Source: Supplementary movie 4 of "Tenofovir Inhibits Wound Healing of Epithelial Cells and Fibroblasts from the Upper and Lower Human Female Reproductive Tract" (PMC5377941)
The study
The authors grow primary epithelial cells and fibroblasts from the human female reproductive tract (endometrium, endocervix, ectocervix; hysterectomy tissue), scratch the confluent layer with a pipette tip, and test whether the anti-HIV drugs tenofovir (TFV) and tenofovir alafenamide (TAF) affect what follows.

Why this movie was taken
It shows the scratch model in ectocervical epithelial cells, which are squamous and, unlike the endometrial and endocervical cells, do not polarize. Cells were plated in a 96-well plate, scratched, and placed immediately in an IncuCyte Zoom imager (10X objective). One panel, greyscale, no fluorescent marker described. One image every 15 min for about 24 h; the printed clock (day, h:min) runs from 0:00, just after the scratch, to 23:15. No scale bar is visible or stated. The caption names no drug; the text cites the movie beside the TFV data, so whether these cells are untreated is not certain.

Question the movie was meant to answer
What do ectocervical epithelial cells, and the area cleared by the scratch, do during the day after scratching, and through what cell behaviour?

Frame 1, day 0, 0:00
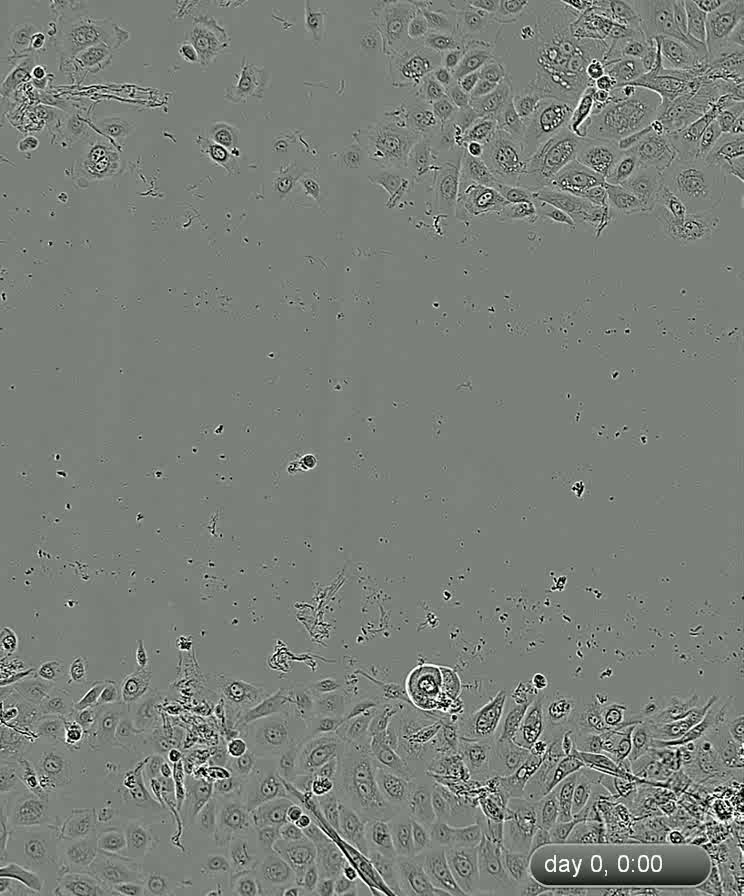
These are primary ectocervical keratinocytes, the squamous cells that, stacked in many layers, line the vaginal face of the cervix and form a barrier. In culture they form a flat sheet held together by cell-cell junctions and anchored to the plastic by integrins. In other squamous epithelia, losing neighbours on one side prompts edge cells to flatten, extend actin-driven lamellipodia and crawl into the free space, pulling or being followed by cells behind; division adds cells more slowly. The experiment asks whether these cells refill the cleared area in a day, and whether they do so as a cohesive sheet, as single cells or by proliferation.

Just after scratching, repair has not visibly begun. The tip has left a broad strip holding only fragments and one isolated rounded body, which could be a dislodged cell or a remnant of one. The lower sheet is nearly continuous, its cells polygonal to spindle-shaped with clear nuclei and nucleoli, and its edge shows no consistent broad protrusions into the gap. Across the wound, one part is a cohesive island of very unequal cells, some large and granular, perhaps more differentiated or stressed; the other holds only scattered cells, so junctional contact differs along this margin. A swollen, refractile body at the lower edge suggests mechanical injury. Rounded cells within the sheet could be injured or dividing, and viability cannot be judged without a marker.

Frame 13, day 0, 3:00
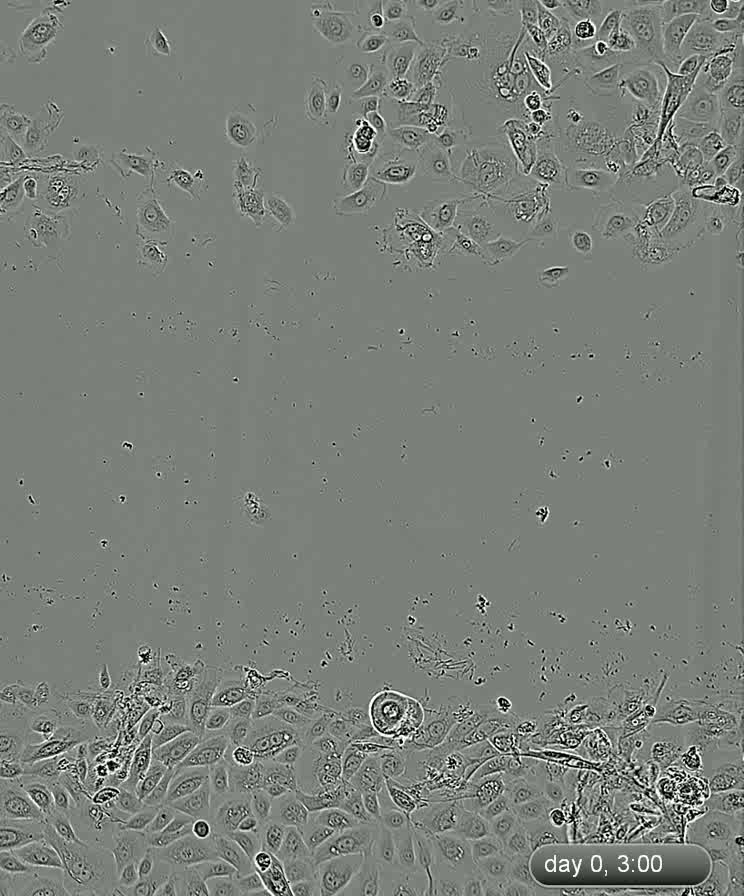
The sheet has begun to crawl, unevenly. Between 1:30 and 3:00 the rows behind the lower edge streamed gapward together at about a third of a cell length per hour, faster than the edge itself, so followers are moving from the outset rather than waiting to be towed. Edge cells now reach past the swollen body, which has barely moved relative to the debris on the plastic. They have advanced by about one cell width in contact with those behind, and thin, flat lamellae fringe part of the front. This probably reflects actin polymerization and new integrin contacts at the free side, with junctions holding the followers.

The opposite island has advanced little, though one or two cells have separated into the gap. The scattered cells beside it change shape and neighbours, moving individually with weaker direction. The lone rounded body in mid-gap flattened and spread by about 1:00, so it is probably a surviving cell that reattached.

Division is already under way but adds little cover: a rounded cell in the lower sheet became a pair by 0:30 and one in the opposite island by 2:00, fitting mitosis. Another island cell rounded up by about 1:30 and is now a dense, two-lobed body: division or death, not yet distinguishable.

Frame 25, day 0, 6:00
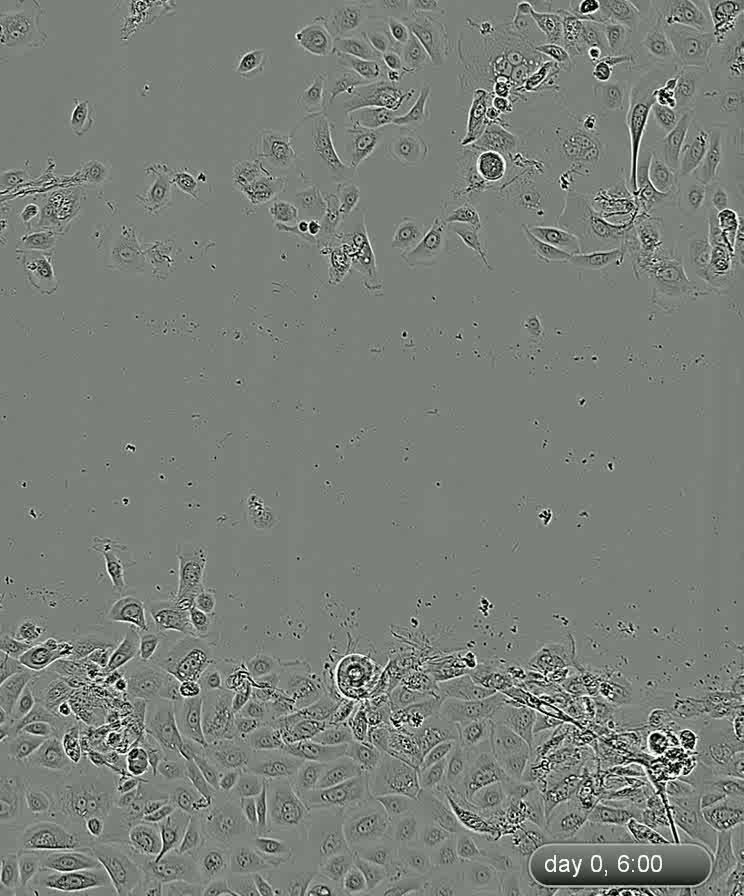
The lower sheet now advances as a connected layer, but its front has broken into fast and slow stretches. At the end with an early foothold, a cluster of cells pushed out from about 5:00 and by 6:00 leads by two to three cell lengths, one elongated cell at its tip and another apparently detached. These behave like leader cells, with Rac-driven protrusion probably outpacing followers. Elsewhere the edge gained only about one cell length. Rows behind it moved the same way, so collective crawling explains most of the advance.

The swollen body, nearly still before, has now shifted toward the gap while debris on the plastic stayed put; the sheet is probably carrying it.

The opposite island loosens rather than advances: its cells elongate and separate, and a granular one slid sideways along the margin. A smoothly rounded cell, there by 5:30, may be entering mitosis, but no daughters are visible. The lone mid-gap cell has not migrated, so spreading alone did not make it motile.

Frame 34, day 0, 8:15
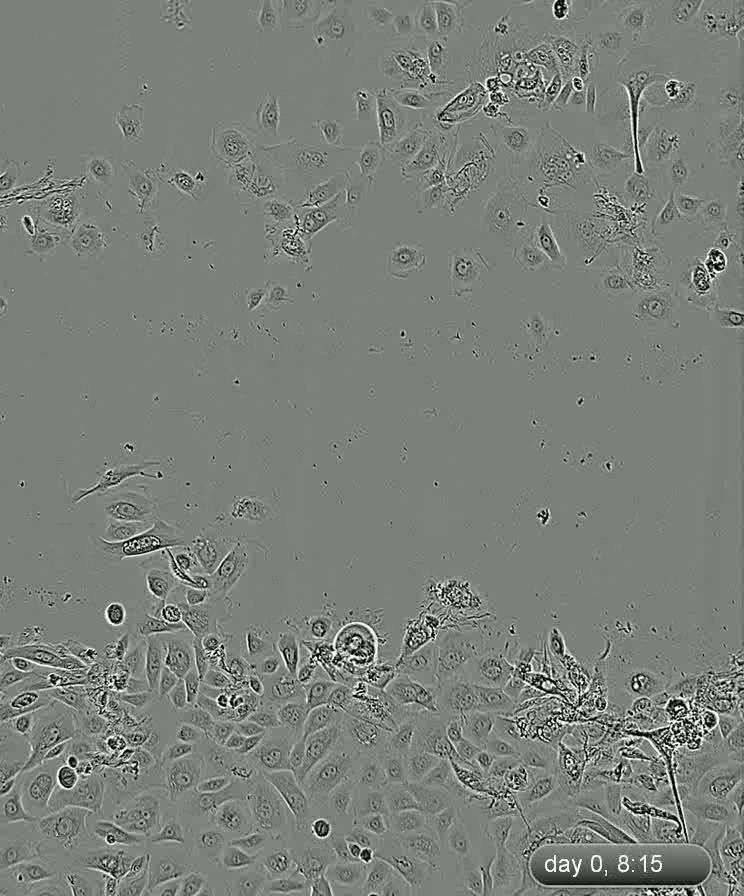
The front cluster has become a finger of loosely linked cells, fed from behind as well as pulled from its tip. It advanced about two more cell lengths. A granular cell that sat within the sheet at 6:00 left a rounded neighbour behind, passed between or over others, and now lies near the lead. Followers therefore crawl actively and exchange places, probably by remodelling their junctions. The tip cell stretches mostly along the wound, so its polarity is not locked onto the gap.

The slower stretches advanced less, and the swollen body moved with them, supporting passive carriage by the sheet.

Division continues on both sides. In the opposite island the rounded cell cleaved by 6:45; a neighbour that had rounded up against it by 6:15 cleaved by 7:00, leaving four compact bodies. The first pair had flattened by about 7:30, which fits mitosis and respreading. Deep in the lower sheet at least two rounded cells became pairs by 7:30. So few events add little cover yet; migration still dominates. The opposite island keeps shedding single cells, and the lone mid-gap cell stays put.

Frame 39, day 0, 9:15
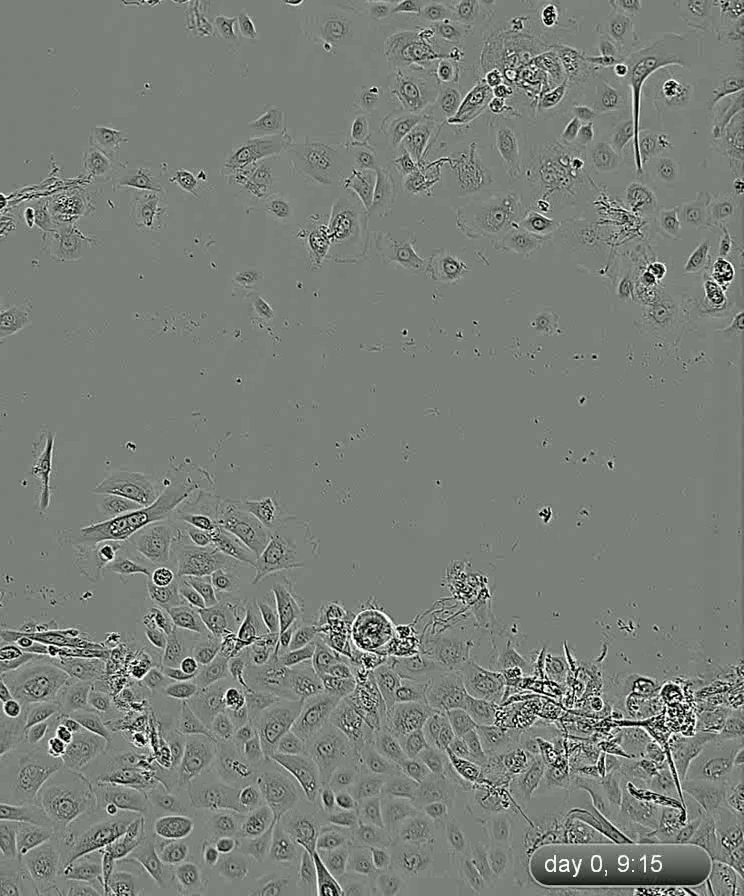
The finger is now thickening into a broad, better-connected front rather than lengthening. Its foremost attached cells gained less than a cell length, while followers crowded into its base and flank, closing spaces between them. Broad lamellae now fringe the side facing the swollen body, and there the front has come up against the lone mid-gap cell that reattached earlier. The granular cell has stretched long and extends a lamella obliquely into the gap.

The former tip cell slid sideways along the wound, turned to point across it, and now stands alone. The finger held together without it, which weakens the idea that this cell was pulling it; traction is probably shared among many cells.

Division continues: two rounded cells deep in the lower sheet became pairs, one by 8:45 and one by about 9:00, probably mitoses. Another nearby became a cluster of refractile lobes, which could be division or death. A detached cell beside the finger's base, round from 8:00, became two-lobed at 8:45 but respread by 9:00 as one cell holding a dark, compact body, so its cleavage may have failed.

The opposite side makes no coordinated advance; its shed cells wander only slightly.

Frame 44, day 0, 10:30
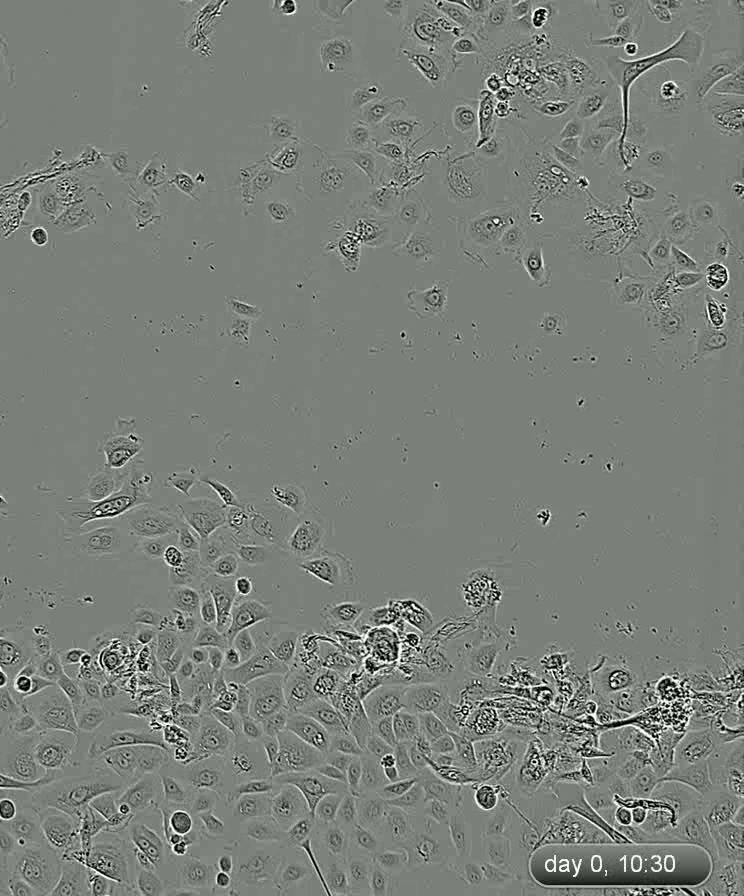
Leadership at the finger's tip is changing hands again. The granular cell swung its long protrusion from oblique to nearly straight across the gap by 10:00, then withdrew it and shortened. The cell beside it crept past by about one cell length and now leads, with a lamella on its free side. A follower from the base travelled up the flank facing the swollen body, briefly compacted at 10:15 and respread with a fresh lamella. Such swaps suggest competing, short-lived protrusions rather than fixed leaders. The former tip cell has wandered sideways, almost out of view.

A fibrous strand along the lower margin collapsed into a clump between 9:45 and 10:00, probably releasing tension from cell pulling. The swollen body lost its smooth rim and slipped back slightly, so carriage is not steady.

Two neighbouring cells deep in the sheet, round by 9:30, each became a pair by 10:00, and another pair formed by 10:15; two more remain round. The earlier lobed cluster instead dissolved into a granular patch, which favours death. The respread detached cell now shows two nuclei in one outline, fitting failed cytokinesis; in other squamous epithelia, cells that fail mitosis can become polyploid and differentiate (PMC7370216). Opposite, single cells enter the gap without a coherent front.

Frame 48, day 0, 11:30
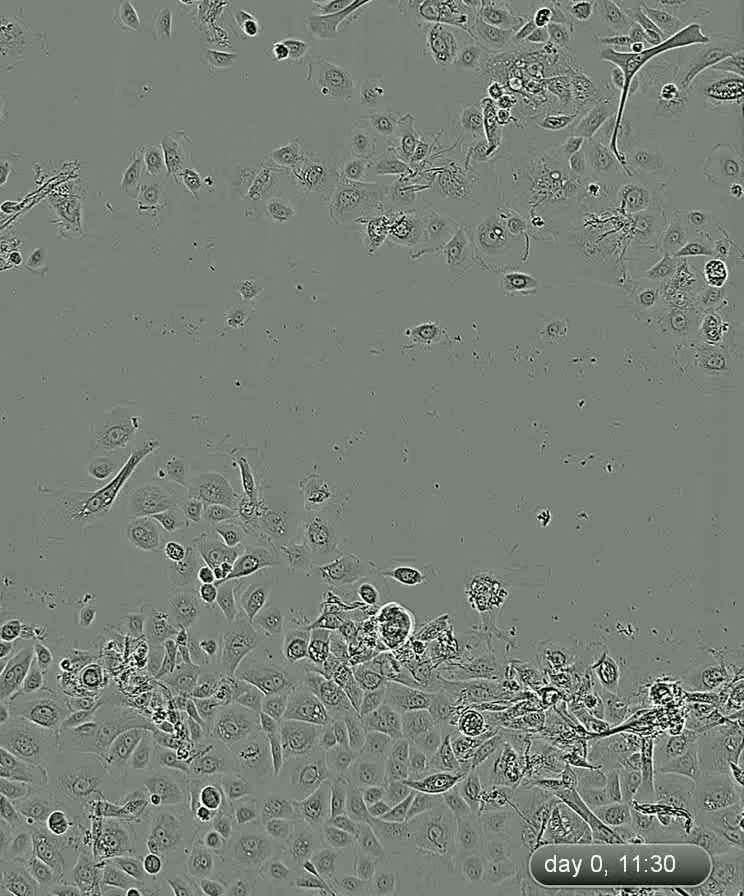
The finger keeps gaining ground while its cells turn toward the gap. Its leading cell and the front rows behind it moved about half a cell length in the hour. Behind the leader, the granular cell re-extended by 11:00 into a long spindle angled across the wound, weakening any idea that its retraction ended its forward role. A flank cell likewise swung from oblique to nearly straight across, with a thin lamella at its free end. Both probably repolarized toward open substrate.

The swollen body regained its smooth rim and moved gapward again; compact cells have emerged beside and ahead of it.

Within the finger, a cell that rounded by 11:00 became a pair by 11:30, fitting mitosis. Beside it, a cell round since 10:15 split in two by 11:00 and its parts then broke up into small lobes: blebbing daughters or death. A granular round body lodged in the finger has been carried along since the start without spreading or dividing, far too long for mitosis.

Opposite, one detached cell crawled about a cell length into the gap and another turned sideways, still without a joint front.

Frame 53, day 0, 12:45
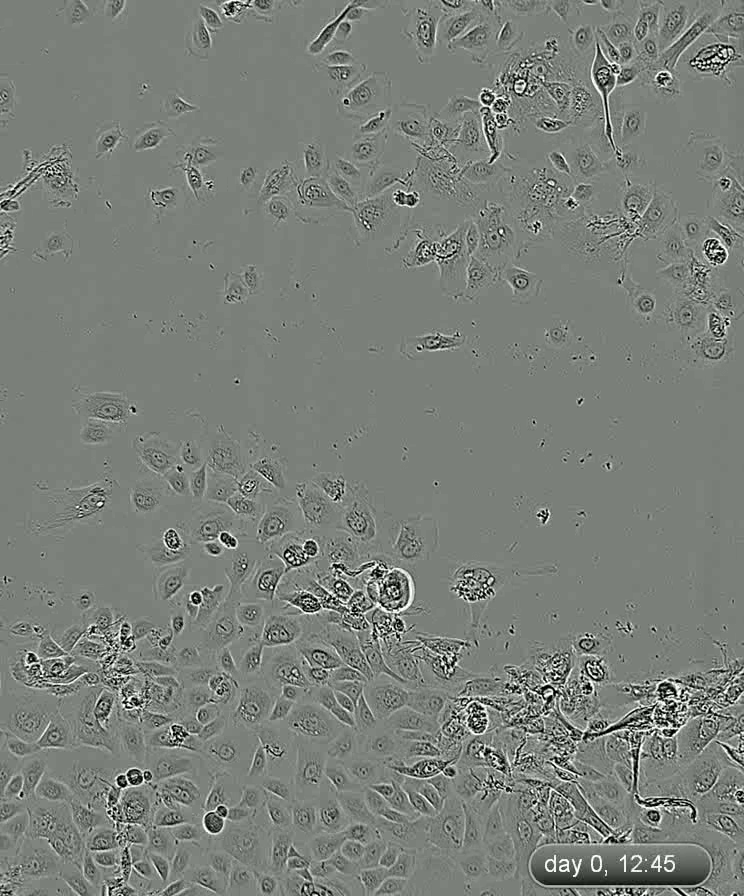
The finger is gaining ground again, now as a broad row rather than a spearhead. Several cells along its front moved forward together by about one cell length, while its two foremost cells crept farther into the gap and lost contact with those behind. The granular cell pulled in its long protrusion between 12:00 and 12:30 and was overtaken, so its re-extension at 11:00 did not restore its lead. The spindle-shaped flank cell also shortened, yet the front kept advancing, which again suggests shared traction.

A compact cell ahead of the swollen body elongated, then spread a wide lamella on free substrate by 12:00. The swollen body followed gapward, probably carried by the sheet, while the strand-covered margin lags.

Within the finger, the rounded neighbour of the refractile lobes cleaved by 12:15, and by 12:45 at least one of the small bodies had begun to flatten, so successive divisions with slow respreading now look likelier than death.

Opposite, a cell rounded by 12:15 became a pair by 12:45, fitting mitosis. An edge cell ventured out and returned, and a detached cell elongated along the wound with little displacement. Even so, the island's central edge cells as a group now drift gapward at about a quarter of a cell length per hour.

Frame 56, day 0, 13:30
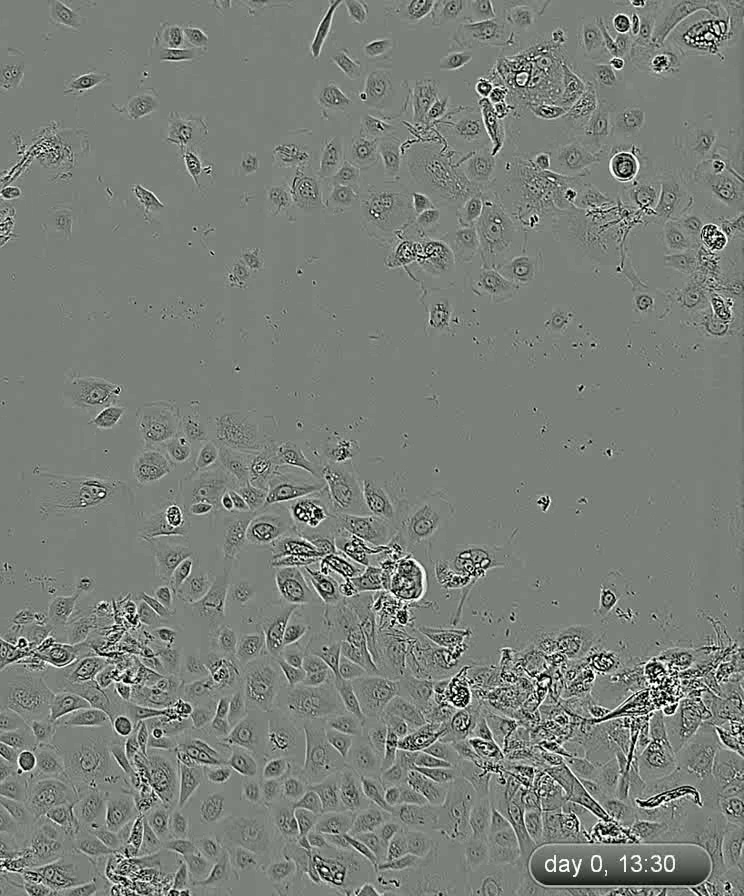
The finger's front is filling in behind its outriders. Its attached cells advanced by up to about half a cell length relative to debris on the plastic, while the two detached cells ahead barely moved, so the space between them narrowed. The swollen body shifted mainly along the wound, again showing that its carriage is irregular.

The strand-covered margin is no longer wholly passive: one compact cell left it, travelled about a cell length into the gap and now has a tapered body and thin lamella. It probably found free substrate beyond the tangle.

On the opposite side, the detached cell that had lain along the wound contracted and turned back toward its island. A long spindle cell abruptly withdrew its process by 13:00, rounded up, and moved beyond the process's former tip; mitosis or loss of adhesion could explain the rounding. The pair formed at 12:45 has flattened, supporting division. Within the finger, small refractile bodies flattened into thin cells by 13:15 and a two-lobed body became two narrow ones, which favours division over death; a vacuolated neighbour, pressed against a small round body, looks increasingly stressed.

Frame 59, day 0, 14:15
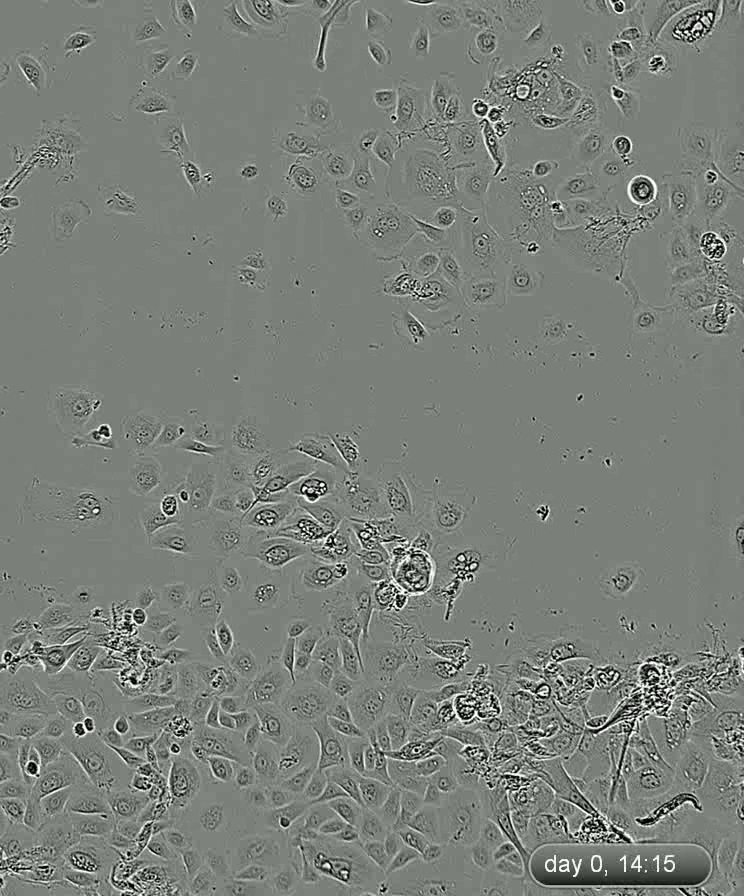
The finger is now advancing more from within and along its flank than at its tip. Measured against debris on the plastic, its foremost attached row gained a quarter of a cell length or less, while cells behind moved up by half to almost one length. Followers are therefore probably crawling on their own traction, not simply being towed. One of them is a strongly vacuolated cell that flattened as it moved, which weakens my reading of progressive decline. Flank cells kept their lamellae and shifted forward and along the wound, and the swollen body moved gapward again. The lone cell from the strand-covered margin crept about half a length farther, then spread into a disc.

The smaller outrider rounded by 13:45 and was a pair by 14:15, probably a division in a detached cell. Two rounded cells deep in the sheet also became paired or lobed, fitting mitosis.

Opposite, the central island cells kept drifting gapward together by about a quarter of a cell length, so this side now contributes, although one edge cell there spread a broad lamella and then elongated with little net advance. A large rounded cell shifted without dividing.

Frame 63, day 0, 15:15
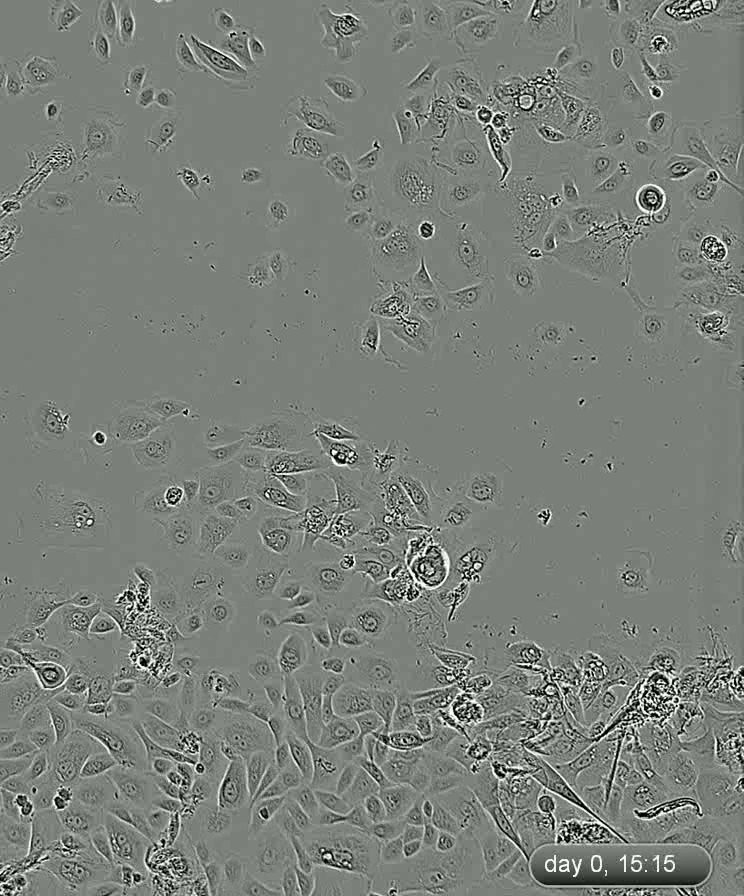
The finger is advancing again at its front and flank, while cells at its base pull their trailing ends free. Its front row gained roughly half a cell length and has drawn level with the outriders. The vacuolated cell pushed up to the leading edge, and a flank cell ahead of the swollen body crawled about one length into open substrate. That flank as a whole now slides along the wound by about half a cell length per hour, faster than it advances. At the base, spindle-shaped cells still tethered at 14:45 shortened into compact cells by 15:00, probably through rear adhesion release and actomyosin contraction.

Opposite, one island cell crept a cell length, mostly along the wound, and a neighbour spread a broad lamella behind it; the central island cells as a group gained about a quarter of a length. The gap at its narrowest is now about one to two cell lengths, with no contact.

A scattered opposite cell, round at 14:30, was a pair by 15:00 and then flattened; two cells deep in the sheet became pairs by 15:15. These fit mitosis. One of the outrider's two bodies is still round, while a thin flattened fringe beside it suggests that the other has already spread.

